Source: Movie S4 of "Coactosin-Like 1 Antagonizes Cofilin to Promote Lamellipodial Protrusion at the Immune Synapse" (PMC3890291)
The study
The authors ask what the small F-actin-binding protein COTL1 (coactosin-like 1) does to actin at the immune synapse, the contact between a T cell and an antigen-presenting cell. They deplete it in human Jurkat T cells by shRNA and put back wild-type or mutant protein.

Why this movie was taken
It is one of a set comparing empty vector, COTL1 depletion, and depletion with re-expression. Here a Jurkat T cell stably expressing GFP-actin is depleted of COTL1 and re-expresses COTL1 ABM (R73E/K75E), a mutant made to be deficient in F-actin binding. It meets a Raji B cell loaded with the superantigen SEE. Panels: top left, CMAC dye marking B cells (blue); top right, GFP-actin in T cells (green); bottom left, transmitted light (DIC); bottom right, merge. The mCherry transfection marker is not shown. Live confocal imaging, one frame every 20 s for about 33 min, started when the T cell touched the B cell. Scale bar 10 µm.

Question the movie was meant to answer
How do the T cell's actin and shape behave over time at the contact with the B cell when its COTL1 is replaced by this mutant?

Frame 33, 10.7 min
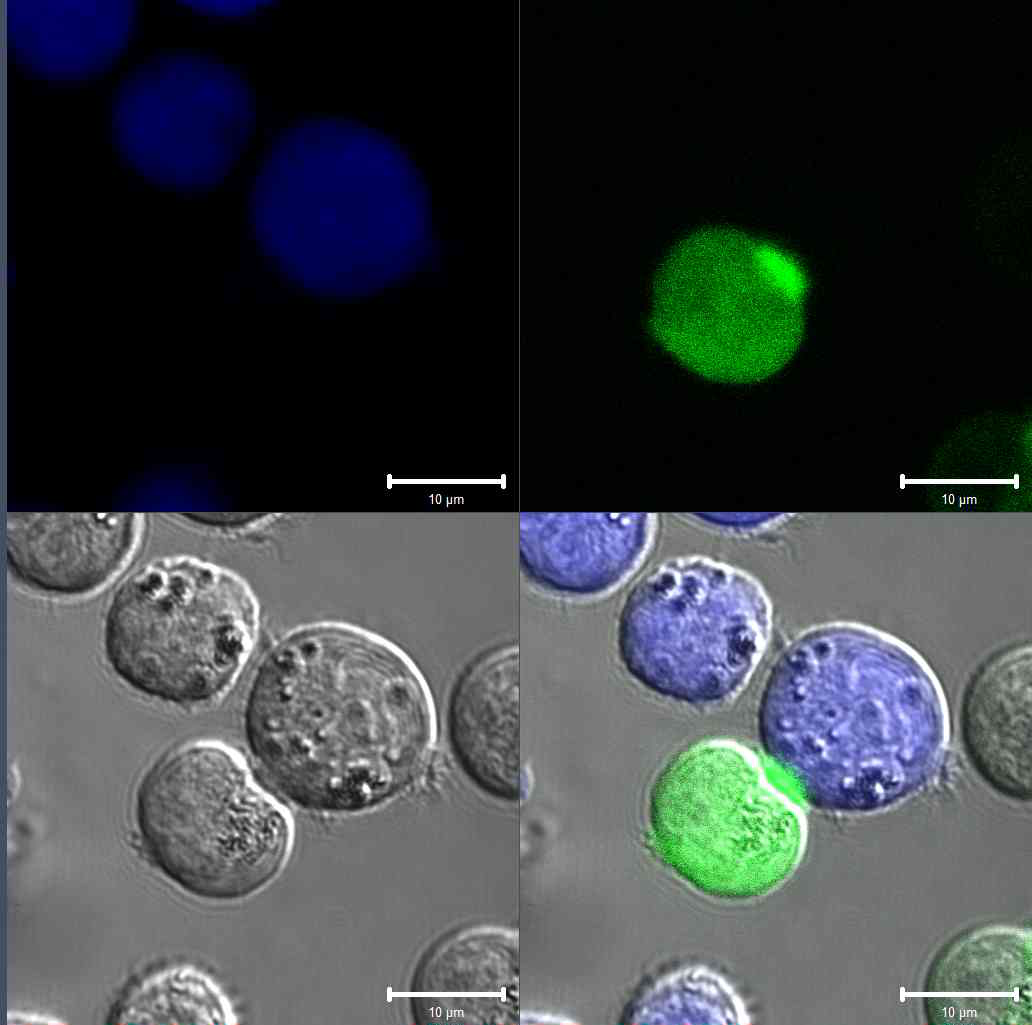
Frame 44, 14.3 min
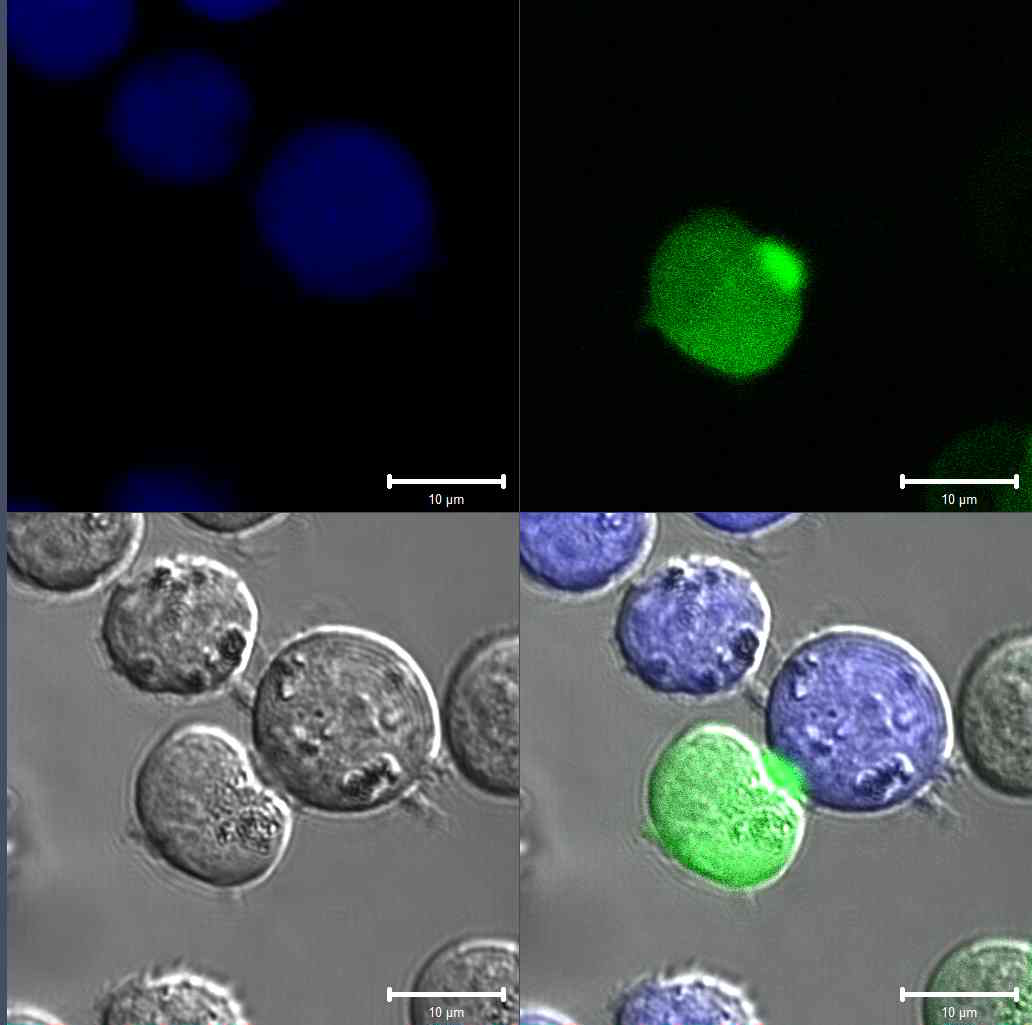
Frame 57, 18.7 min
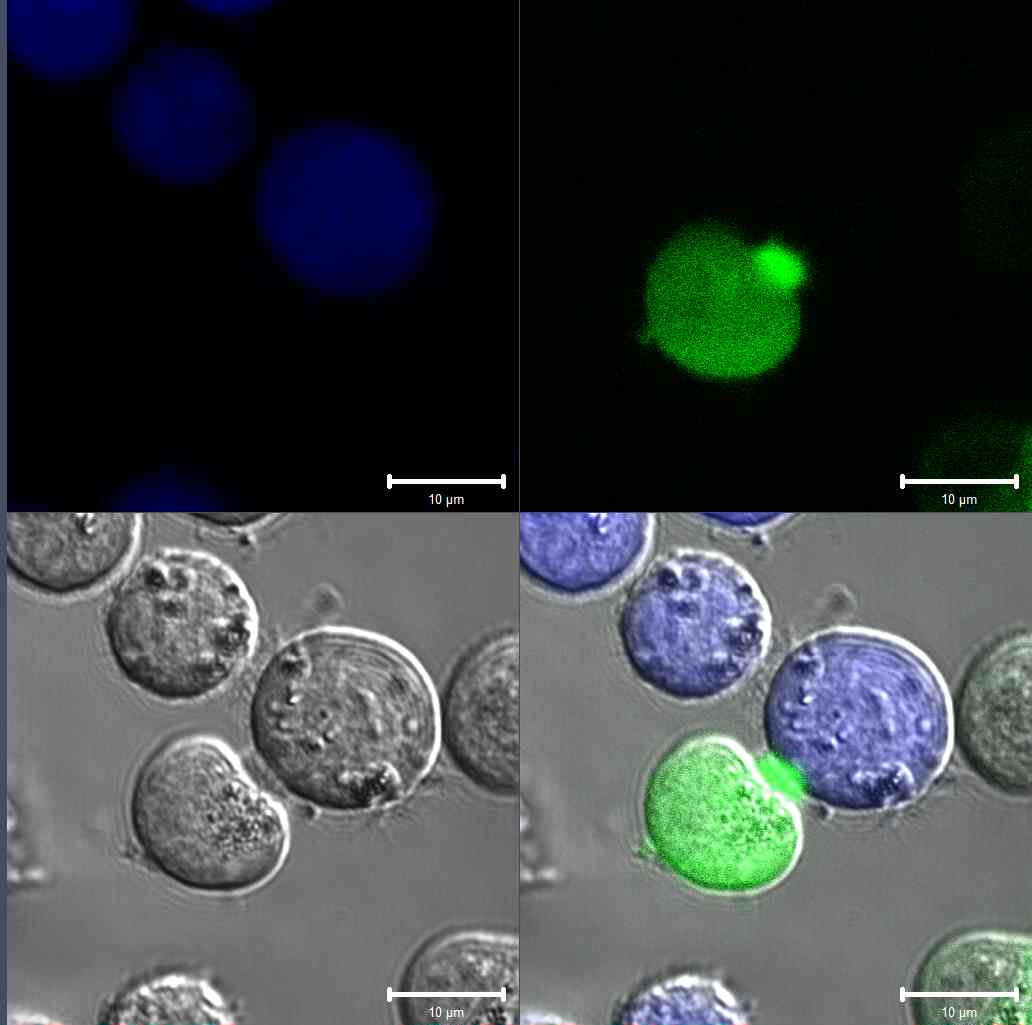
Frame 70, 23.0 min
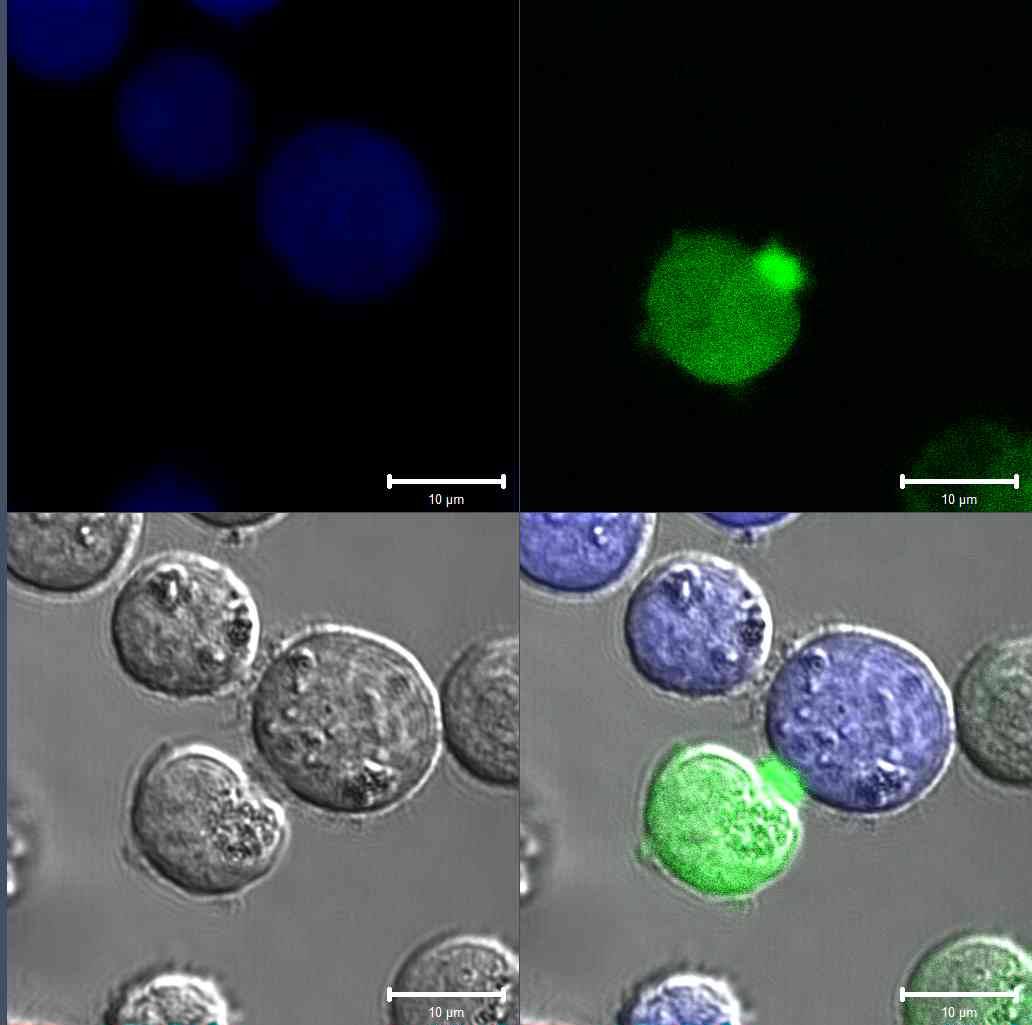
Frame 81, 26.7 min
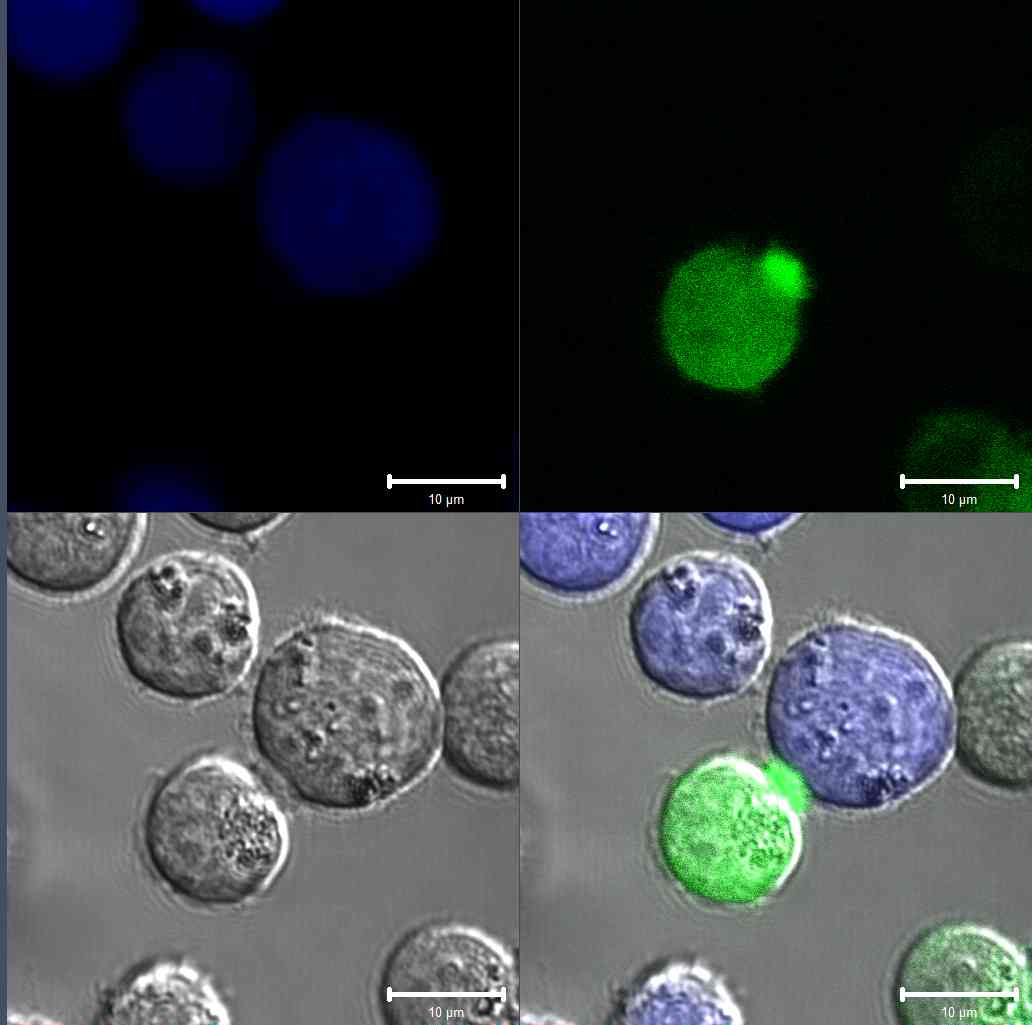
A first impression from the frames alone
Synaptic actin reaches a fixed projected size by about 8 min, then changes shape from band to plug rather than growing or dissolving. Seen: the GFP-actin band lengthens until about 8 min, then shortens along the B cell while deepening, and stays bright to the end. Lengths times depths from the notes (about 6 x 2.2, 5 x 2.7, just under 5 x 3.1 and 4 x 3.5 µm) all give roughly 13-15 square µm, against about 5 at 5 min. Inference: there is a growth phase of about 8 min, then compaction at nearly constant projected area. Loss of contact width would then come from redistribution (inward flow, contraction or recoil of a poorly anchored margin), not from net filament loss. A simple model in which weak COTL1 binding lets filaments be severed away would predict shrinking actin instead. These are rectangle estimates in one plane from one cell.

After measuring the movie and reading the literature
Synaptic actin band narrows into a plug
In one mutant T cell the bright actin band touching a B cell stops growing in slice area at about 8-9 minutes, then gets a third shorter and about half as deep again, but because a round pad that narrows this way should lose volume, the single slice cannot show that its amount of actin stays fixed.

What cannot be tested comes first: there is one slice, one mutant cell, and no inhibitor or photobleaching. The cause of the shape change and the true amount of actin are therefore open.

A T cell touching an antigen-bearing B cell normally throws an actin-rich skirt around it and later withdraws it. This cell, whose COTL1 is replaced by a mutant made unable to bind actin filaments, makes only a pad. The first reader proposed that the pad stops growing at 8 min and then only changes shape.

The pixels support that description in this 1 of 1 cell. Pad area doubles between 5 and 8 min, from 4.9 to 10.6 µm², then stays at 10.2-10.9 µm² until 25 min, while contact length falls from 5.9 to 4.0 µm and depth rises from 2.3 to 3.4 µm. Seven thresholds agree on the shape change; area changes by -4 to +19% over about 9-19 min, with the bright core growing. The hand-made rectangles were about 30% too large.

Rotation of the pair is unlikely: it would need about 47° of tilt plus an off-centre cut and would shorten the distance between cell centres, which instead grew from 13.0 to 14.0 µm.

The inference that no filament is lost does not follow. If the pad is round when seen from the B cell, a shorter length at constant slice area means 14-29% less volume and 8-21% less excess GFP-actin over 9-19 min. If it is a sheet of unchanging hidden width, signal rose 9-23%. One plane cannot choose. The argument against severing is also weak, because the paper's model has short filaments accumulating.

Contacts narrow in 4 of 4 cells measured (S1-S4). Narrowing with deepening occurs in 2 of 4, the two lacking COTL1 that binds actin; depth falls in vector and wild type. The area plateau to 25 min occurs in 1 of 4: the COTL1-depleted cell's pad holds to about 19 min, then loses a fifth, though its cell slice shrank about 8% as well.

The likeliest account is ordinary synapse contraction acting on a small pad. Separation of the cell bodies may add to it, but half the deepening came before separation, and late separation went with less depth, so it is not the main cause. One margin retreats abruptly after 9 min. Contact contraction after spreading, lost with myosin IIA knockdown, is published for T cells on bilayers (PMC3421155). The source prints these frames in Fig 3E but does not measure the pad. What remains new is a measured time course in one cell.

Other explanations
(1) Net actin loss from the pad hidden by projection, as main driver (about 30%). For: axisymmetric signal -8 to -21% in S4; in S2 -27% over 9-19 min and -53% by 25 min, and there slice signal itself falls 6% then 29%. Against: slice signal in S4 rises 9-23%, and clipping hides densification. Note the S2 cell slice also shrank about 8% (162→149 µm², frames 25-73), so some of its loss may be focus.
(2) Rotation or focal drift of a rigid disc (about 8%). A central tilt keeps length; mimicry needs about 47° tilt plus a 2.2 µm offset, and turning the pair that far would shorten in-plane centre distance to 8.8 µm; it grew to 14. Rotation of the pad alone is not excluded by this. DIC sharpness steady (4.9-5.2 in sampled frames). A z shift or cell-shape change after frame 77 is possible.
(3) Display or threshold artefact (under 5% for the shape change): seven thresholds agree on length and depth; constancy of area is threshold-dependent.
(4) Bleaching (unlikely): cytosol 124→111; relative thresholds correct for it.
(5) Mutant-specific fixed actin amount (under 10%): plateau to 25 min in 1 of 4 cells; the depleted cell S2 fails it.

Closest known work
Nearest: PMC3421155 (opened in passages). Control T cells on bilayers spread, then show 'a distinct contraction' of contact area, absent after Myh9 siRNA. Same: spread-then-contract of the contact. Differs: en face contact, normal COTL1, no pad depth or actin amount. It also notes that earlier cell-cell work suggested myosin IIA is not required for synapse formation, so the myosin cause may not carry over.
PMC4523204 (opened in passages): depth-to-width of resolved F-actin structures falls from 2.6 early to 0.7 late in T:APC couples. Opposite direction to the pad here (about 0.4 to 0.85), but for sub-interface structures in primary cells.
PMC7049817 (opened in passages): WASP foci and myosin II maintain synaptic tension; a possible mechanism, not this shape change.
PMC3290643: not readable here, known only as cited.
PMC3890291 (source, opened): vector lamellipodia retract to a band; no ABM pad measurement.
Left as new: only the measured length, depth and area course of one mutant pad.

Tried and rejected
Global rotation of the pair (centre distance rises instead of falling). Repeated frames (none). Threshold artefact for the shape change (seven thresholds agree). Bleaching as cause (10% cytosol fall). Stretching by cell separation as sole cause (half the deepening comes before it, and late separation goes with less depth). Reading the late area drop as actin loss (whole cell slice shrinks then). Insensitivity: the same code sees S1 fall from 77 to 6 µm² at 1.5x; in S1 and S3 it includes lamellipodia and some bright cytosol, with up to 43% (S1) and 19% (S3) saturated pad pixels, so those values are coarse.

